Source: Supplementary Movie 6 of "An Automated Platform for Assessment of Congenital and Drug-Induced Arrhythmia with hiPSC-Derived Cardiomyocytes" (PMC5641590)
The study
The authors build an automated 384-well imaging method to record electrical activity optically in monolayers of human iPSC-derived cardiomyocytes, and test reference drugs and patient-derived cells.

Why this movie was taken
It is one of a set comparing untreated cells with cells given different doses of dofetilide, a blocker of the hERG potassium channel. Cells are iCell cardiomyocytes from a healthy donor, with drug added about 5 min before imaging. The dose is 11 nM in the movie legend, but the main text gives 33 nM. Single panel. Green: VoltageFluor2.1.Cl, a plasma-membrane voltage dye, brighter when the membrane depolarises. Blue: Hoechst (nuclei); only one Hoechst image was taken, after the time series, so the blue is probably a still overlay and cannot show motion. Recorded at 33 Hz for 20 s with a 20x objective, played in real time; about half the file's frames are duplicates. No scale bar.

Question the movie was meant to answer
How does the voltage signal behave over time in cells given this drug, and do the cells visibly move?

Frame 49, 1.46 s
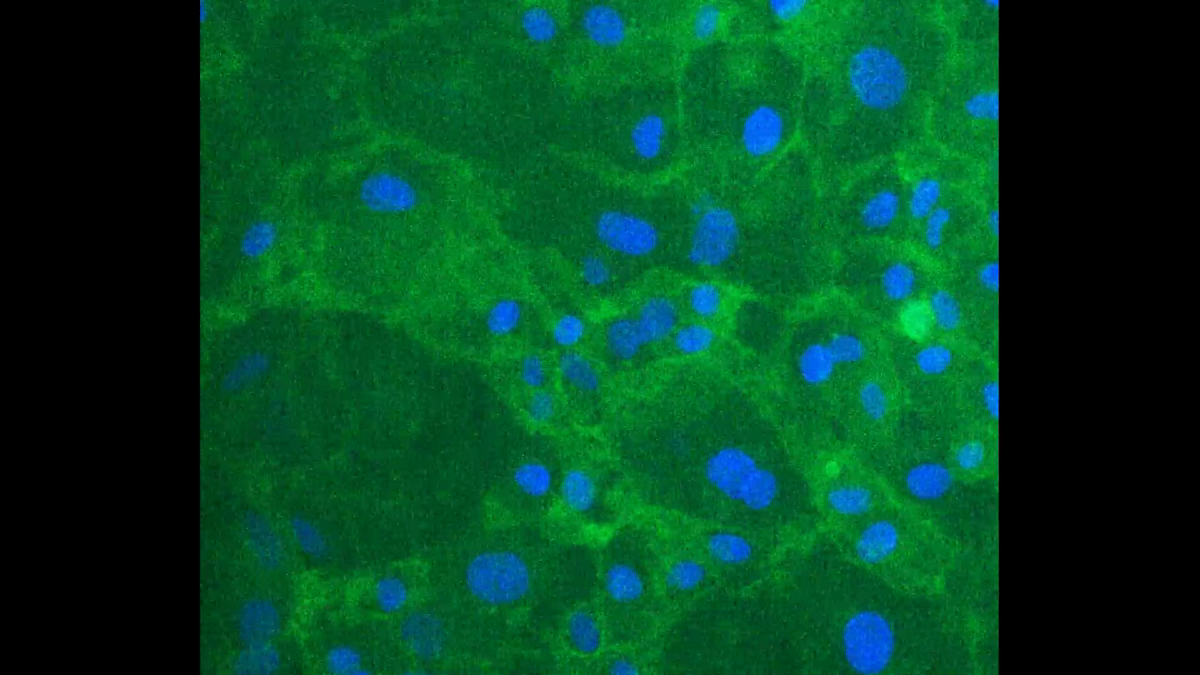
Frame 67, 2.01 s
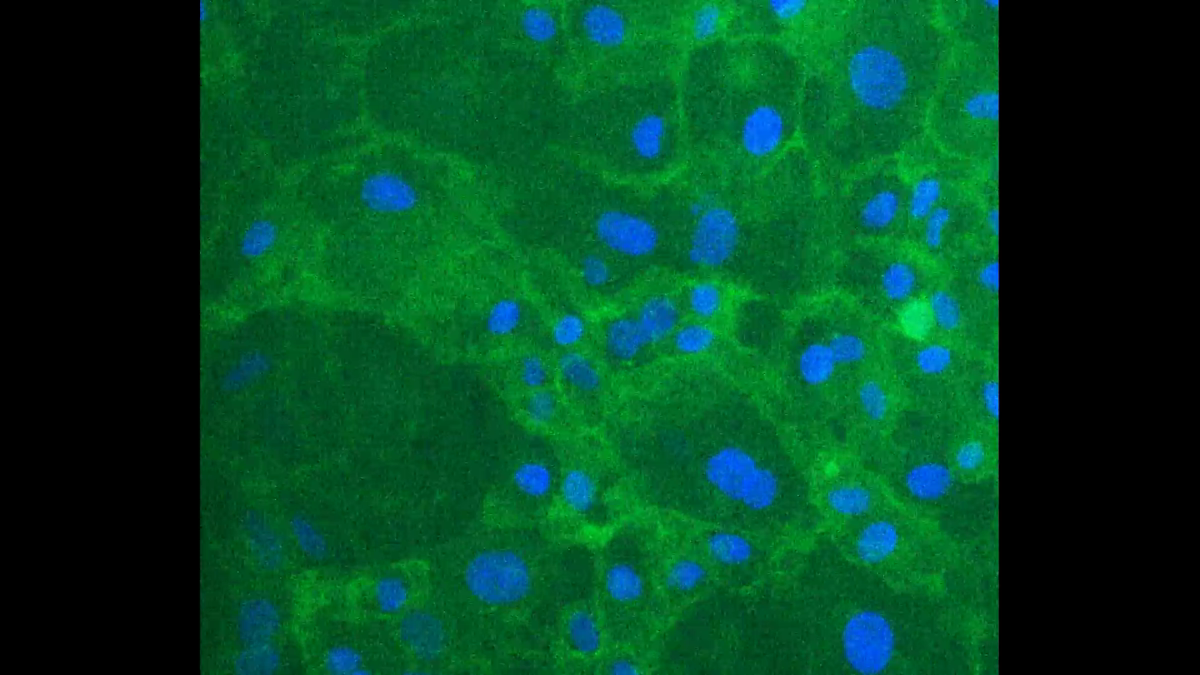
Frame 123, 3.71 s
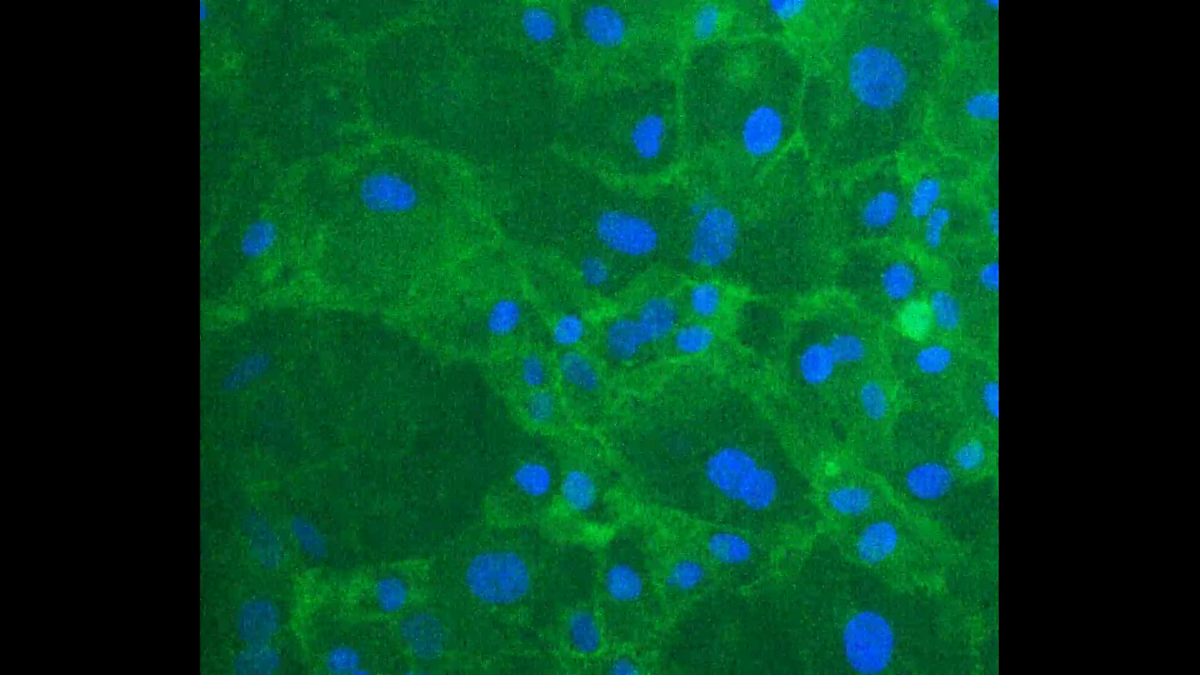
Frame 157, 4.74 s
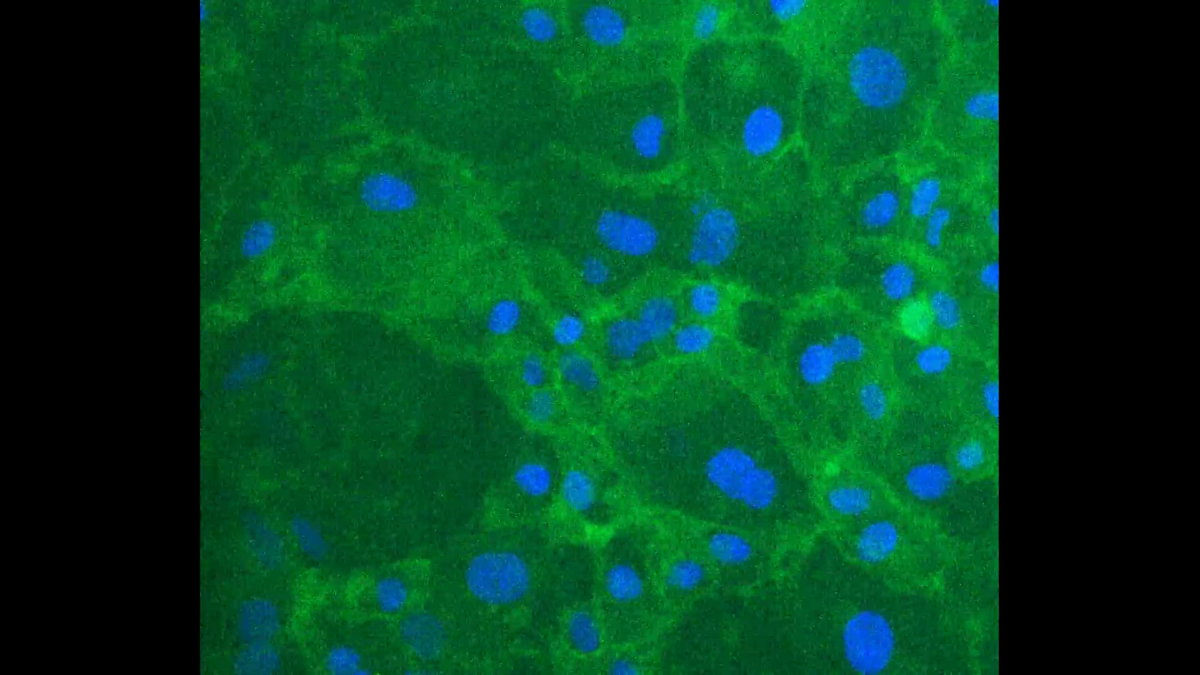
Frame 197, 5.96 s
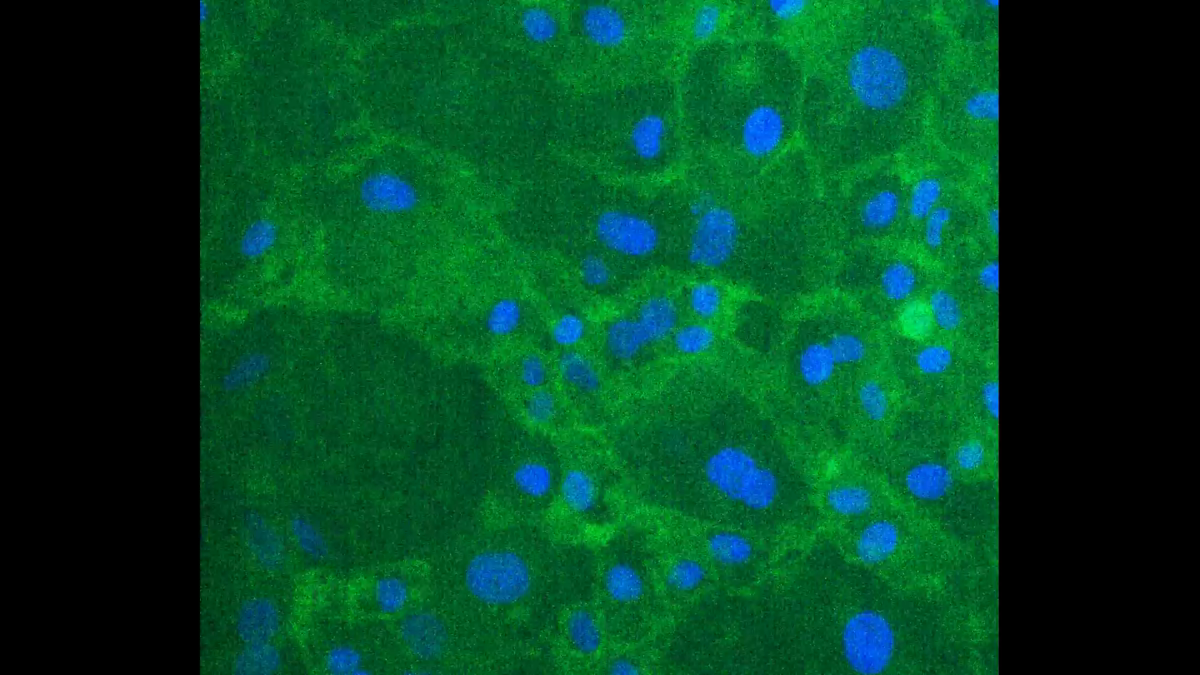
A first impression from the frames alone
Secondary depolarisations come at an almost fixed delay after the upstroke, whatever their size. Timings in the notes put the first secondary peak about 0.66-0.73 s after the main peak in all ten beats, and the second, when present, at about 1.21-1.28 s. First-peak height varies from under 1% (19.85 s) to almost 4% (11.91 s), yet the delay stays within about one or two views. Afterdepolarisations that depended only on when voltage happened to cross the calcium window should vary more in timing as repolarisation varies. Inference: the sheet may have an oscillation with its own period of about 0.55-0.7 s, set by calcium-channel and slow potassium-channel kinetics, which the drug exposes and each upstroke resets. Alternatives are a fast focus outside the field, a circulating wave, or periodic calcium release with exchanger current.

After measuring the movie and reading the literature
Drug-treated heart cells re-fire after a steady delay
In one well of heart cells given a potassium-channel blocker, a small extra voltage peak followed all ten main beats after about 0.68 s almost whatever its size, which fits known models of such extra peaks, although the delay was not the same in a well given a lower dose.

The cause of the steady delay described here is untested: the files hold no calcium signal, pacing, current block or wide field, and the finding rests on one well, ten beats and 20 s.

What is seen is clear. In this dofetilide-treated sheet of human stem-cell heart cells, all ten main voltage peaks are followed by a smaller one, at 0.678 ± 0.026 s, while its rise varies from 0.7 to 3.1 %. The four quadrants of the field agree. Delay and height are not significantly related, but the trend is positive without the last, weak peak, and a lengthening of a few tens of milliseconds is possible. A second small peak follows in 5 of 9 complete beats, 1.23-1.28 s after the main peak. Two movies without dofetilide show no such peaks.

Several measurements speak against a wider claim. At 3.7 nM the delay was 4.46, 4.20 and 0.57 s after three upstrokes, so the fixed delay does not repeat there. Spacing between small peaks in that well was mostly 0.5-0.6 s but spread to 0.37-0.75 s late in the movie. At 100 nM the rhythm is steady at 0.633 s, yet the 33 nM trace in Figure 3A is nearer 0.8 s by eye. The gap before the next main beat is 0.83-1.11 s and depends on trough depth. A rule that larger small peaks end the run holds for 9 of 9 first secondaries, but fails over all 14, and a take-off rule depends on how the baseline is removed.

The best explanation, at about 70 %, is the standard one: calcium-current reactivation gives the partly depolarised membrane an oscillation, and each upstroke restarts it. The reader's argument that this mechanism should give more variable timing is not supported: models of it give intervals insensitive to conductance and modest latency changes (PMC6283611), and tissue coupling damps variation (PMC12047796). Isradipine removes the late notches at 3 nM dofetilide in Figure 5C, in agreement but at another dose. A regular outside clock is not supported. Another origin for the small peaks is not excluded: main beats show about 10 ms of lag down the field, first secondaries none and second secondaries about 12 ms across it, with errors that are probably too small.

The source paper plots such traces in Figure 3A and Supplementary Figure 3c and calls them subthreshold action potentials, but measures no delay. What is left as new is a set of beat-by-beat numbers for a known behaviour.

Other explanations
1. Regular focus outside the field on its own clock, about 5 %. Against: best single period R 0.556, no better than shuffled intervals (null 95th percentile 0.569); the same test gives 0.997 in Movie 7. A focus reset by each beat is not excluded.
2. Circulating wave or another origin for the small peaks, about 12 %, raised after the re-check. An injected 10 ms delay across the field is recovered as about 10 ms, so the test is sensitive. Observed total lag: main 10.2 ± 2.0 ms in y, -0.7 ± 2.3 in x; first secondary 1.8 ± 2.8 and -2.2 ± 2.9; second secondary 3.3 ± 3.5 and 12.3 ± 3.4. Slow in-field propagation of the first secondary is ruled out, but directions may differ. Errors assume independent blocks and are probably too small; 5-10 events, 61 ms sampling. Against: peak size is graded.
3. Periodic calcium release with exchanger current, about 10 %; no calcium data, cannot be tested.
4. Artefact (bleach, encoding, focus, motion), 1-2 %: no duplicates among kept frames, negligible saturation, absent in Movies 4 and 8 by the same method, similar traces in the authors' figure.

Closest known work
Nearest: PMC6283611 (opened). SAME: inter-EAD interval insensitive to maximum conductance and set by calcium-current kinetics; latency changes little with conductance until an EAD is lost; amplitude falls linearly with take-off voltage, including one hiPSC-CM; amplitude largest near the last cycle; one human-cell entry has latency 600-1000 ms. DIFFERS: models and single-cell literature traces; experimental intervals mostly 200-500 ms. LEFT AS NEW: only the beat-by-beat numbers (delay against height, 10 beats) in one dofetilide-treated hiPSC-CM sheet.
PMC12047796 (opened by passages): model; EADs irregular in single cells, coupling in tissue damps the fluctuation. This would also help explain steady timing here. Paced tissue, weakened calcium-dependent inactivation, no delay-height data.
PMC5379775 (opened by passages): irregular EADs in unpaced pacemaker models, citing hiPSC-CM recordings.
PMC6312222 (not opened, abstract): EADs as mixed-mode oscillations; model.
PMC5641590 (source, opened): plots traces without timing.

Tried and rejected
- Regular external clock: not supported, with Movie 7 as positive control.
- Delay against height, trough, rise, main-peak height and preceding interval: none significant at n=8-10.
- Size or take-off rule for whether another peak follows: height fails over 14 secondaries; take-off depends on baseline removal.
- Spatial lag: my earlier statement that no direction is resolved was too strong; see rival 2. A first attempt failed on empty border blocks.
- One function of previous height and trough for all intervals: 88 % of variance, 84 % leave-one-out, but mostly separates interval types.
- Delay as a dose-independent constant: rejected by Movie 5.
- Literature: no beat-by-beat delay against height found in this preparation in a limited search.

